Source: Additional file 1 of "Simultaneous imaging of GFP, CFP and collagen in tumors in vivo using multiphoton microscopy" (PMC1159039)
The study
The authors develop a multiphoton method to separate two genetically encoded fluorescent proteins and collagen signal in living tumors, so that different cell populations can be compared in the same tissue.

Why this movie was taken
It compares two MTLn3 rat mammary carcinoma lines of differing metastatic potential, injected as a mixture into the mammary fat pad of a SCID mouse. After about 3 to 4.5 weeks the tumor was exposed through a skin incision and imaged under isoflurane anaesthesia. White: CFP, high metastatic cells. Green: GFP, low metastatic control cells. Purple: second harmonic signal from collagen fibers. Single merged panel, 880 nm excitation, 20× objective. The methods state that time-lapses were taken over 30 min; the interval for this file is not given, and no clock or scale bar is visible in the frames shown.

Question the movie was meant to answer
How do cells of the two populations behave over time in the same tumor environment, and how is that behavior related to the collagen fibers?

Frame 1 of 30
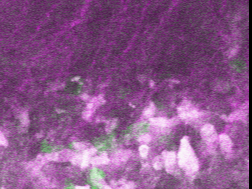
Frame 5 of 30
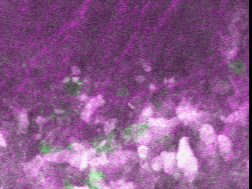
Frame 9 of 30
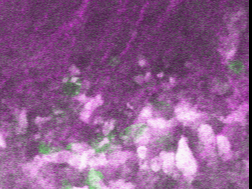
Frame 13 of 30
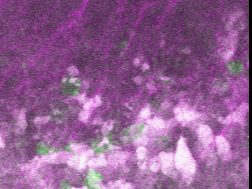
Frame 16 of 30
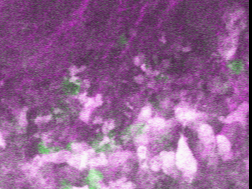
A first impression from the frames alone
Small CFP bodies seem to emerge from the margins of large CFP cells at two sites. Seen: a narrow CFP extension grows at the apex of one large cell (frames 2-3), then a small separate body lies beyond it (frames 4-5) and moves on. A similar projection followed by a separate body occurs at a second CFP cluster around frames 24-25. The parent masses keep their position and rough size. Inference: the bodies could be whole cells squeezing out, leukocytes that were lying against or over carcinoma cells and took up fluorescent material, or motile fragments pinched from carcinoma cells. Known: carcinoma cells can shed large cytoplasmic vesicles, and phagocytes take up tumor material. A fragment origin would be unusual, and it changes what the moving CFP signal means for comparing the two lines.

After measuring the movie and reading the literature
Small bright bodies leave big tumor cell masses
At two places in one movie of a living mouse tumor, a small glowing body about 7 micrometres wide appears beside a large glowing tumor mass as if it had come out of it, but the movie cannot show whether it is a whole cell crawling out, a cell rising into view, a host cell carrying tumor material, or a fragment.

What would settle this claim is a nuclear label, a z-series and a host-cell label, and none can be had from this file. The one control that could be run, whether new bodies appear near bright masses more than chance predicts, was not significant: 5 of 13 or 4 of 9 persistent appearances against 18% of the area, P about 0.06.

The observation itself holds at 2 of 2 sites. At the first, a bright mass has a narrow tip in frame 2, an elongated body just beyond it in frame 3, and a detached body moving up the field in frames 4 to 6. A weak bridge of signal in frame 3 gives way to a gap in frame 4. At the second, a bulge and a faint one-frame projection precede a separate body in frame 24, which then stalls. Here the evidence is poorer: no bridge in frame 24, the bulge outlasts the body's appearance, and the whole field is dimming. The bodies stand 7 to 15 background SDs above noise.

Several measurements limit what can be said. The first body cannot be followed with confidence past frame 7, and the idea that it follows a leader rests on weak links. The bodies measure about 5 to 7.5 um (scale inferred from Figure 4A), smaller than the carcinoma cells of Figure 3. Parent signal loss and colour do not discriminate.

I still think whole cells crawling off the mass are most likely, about 50%, and mainly for the first site. Similar-sized movers leave CFP groups in 1 of 2 other movies, Additional file 3, and the paper outlines movers there as cells. It also reports that motile cells often follow the same path. Entry from another plane (20%), host leukocytes with tumor material (20%) and fragments (10%) remain.

The source shows stills of this movie in Figure 4A but does not discuss the separation step or the identity of small bodies. CFP vesicles up to 2.5 um leaving carcinoma cells in living mammary tumors are published (PMC4448148), as are motile nucleus-free bodies averaging 10 um, including in zebrafish (PMC11906356). What is left here is a two-site description without a cause.

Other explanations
(a) Cell entering the focal plane beside the mass, about 20% (raised). FOR: 8 of 13 or 5 of 9 persistent appearances lie away from masses, and the near-mass excess is not significant; site 2 has no bridge, a bulge that outlasts the body's appearance, and a brightness/focus excursion. AGAINST: at site 1 a weak bridge and an elongated body precede separation. Better for site 2 than site 1.
(b) Host leukocyte that took up CFP material, about 20%. FOR: size; SCID mice keep myeloid cells (established knowledge); Gr1+ and F4/80+ cells take up tumor EV cargo in B16 tumors (PMC4448148). AGAINST: colour close to parent 2, though merged display colour cannot exclude uptake or autofluorescence. No host marker.
(c) Fragment pinched from a carcinoma cell, about 10%. FOR: projection-then-separation order, small size; motile nucleus-free bodies of about 10 um exist (PMC11906356). AGAINST: no proven continuity in 2 of 2 sites; no measurable parent loss, although that test cannot separate a fragment from an overlying cell.
(d) Noise or drift making the bodies themselves: excluded for the bodies in frames 3-6 and 24-30 (peaks 7-15 SD). Not excluded for the faint projection of frame 23 as a real link (band-pass 16, about 4 SD, one frame).

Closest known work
Nearest opened: PMC1159039 (source): motile CFP cells and same-path following in this movie. Left as new: only the description of a separation step at two sites, with identity unknown.
PMC4448148 (opened in passages): intravital imaging of CFP-marked MDA-MB-231 mammary tumors releasing EVs of 2.5 um and smaller; in B16 tumors, neutrophils and macrophages take up EV cargo. Same: CFP bodies leaving carcinoma cells in a live mammary tumor. Differs: several times smaller, release is identified.
PMC11906356 (opened in passages): blebbisomes, average 10 um and up to 20 um, motile, no definable nucleus; released by melanoma cells in 3D collagen and in zebrafish embryos, and isolated from mouse bone marrow. Same: size range, motility. Differs: nucleus and organelles tested; not seen in a mouse mammary tumor in the passages read.
PMC12540046 (opened in passages): commentary on the same.
PMC8234170 (opened in passages): MTLn3 cells and macrophages in alternating streams on thin fibers. Same: cell line, files. Differs: whole cells, no emergence.
PMC6555099 (opened in passages): review; monocytes engulf tumor material in lung capillaries.
PMC3496141 (opened in passages): macrophages and invasion in mammary tumors; nothing on emergence in the passages read.
PMC4484459 (abstract only): large oncosomes, 1-10 um.

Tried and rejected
Leader-follower stream as firm evidence: withdrawn, links break at frames 2 and 8. Near-mass excess of appearances: not significant; a first low-threshold version failed its inverted control and was discarded, stricter thresholds passed. Parent photometry: swamped by brightness changes, and cannot separate a fragment from an overlying cell. Colour ratio: not diagnostic. Size of the mover above the green cell: failed, merged with neighbours. Searches for motile tumor fragments or cytoplasts and for tumor-labelled myeloid cells in mammary tumors: no direct match.

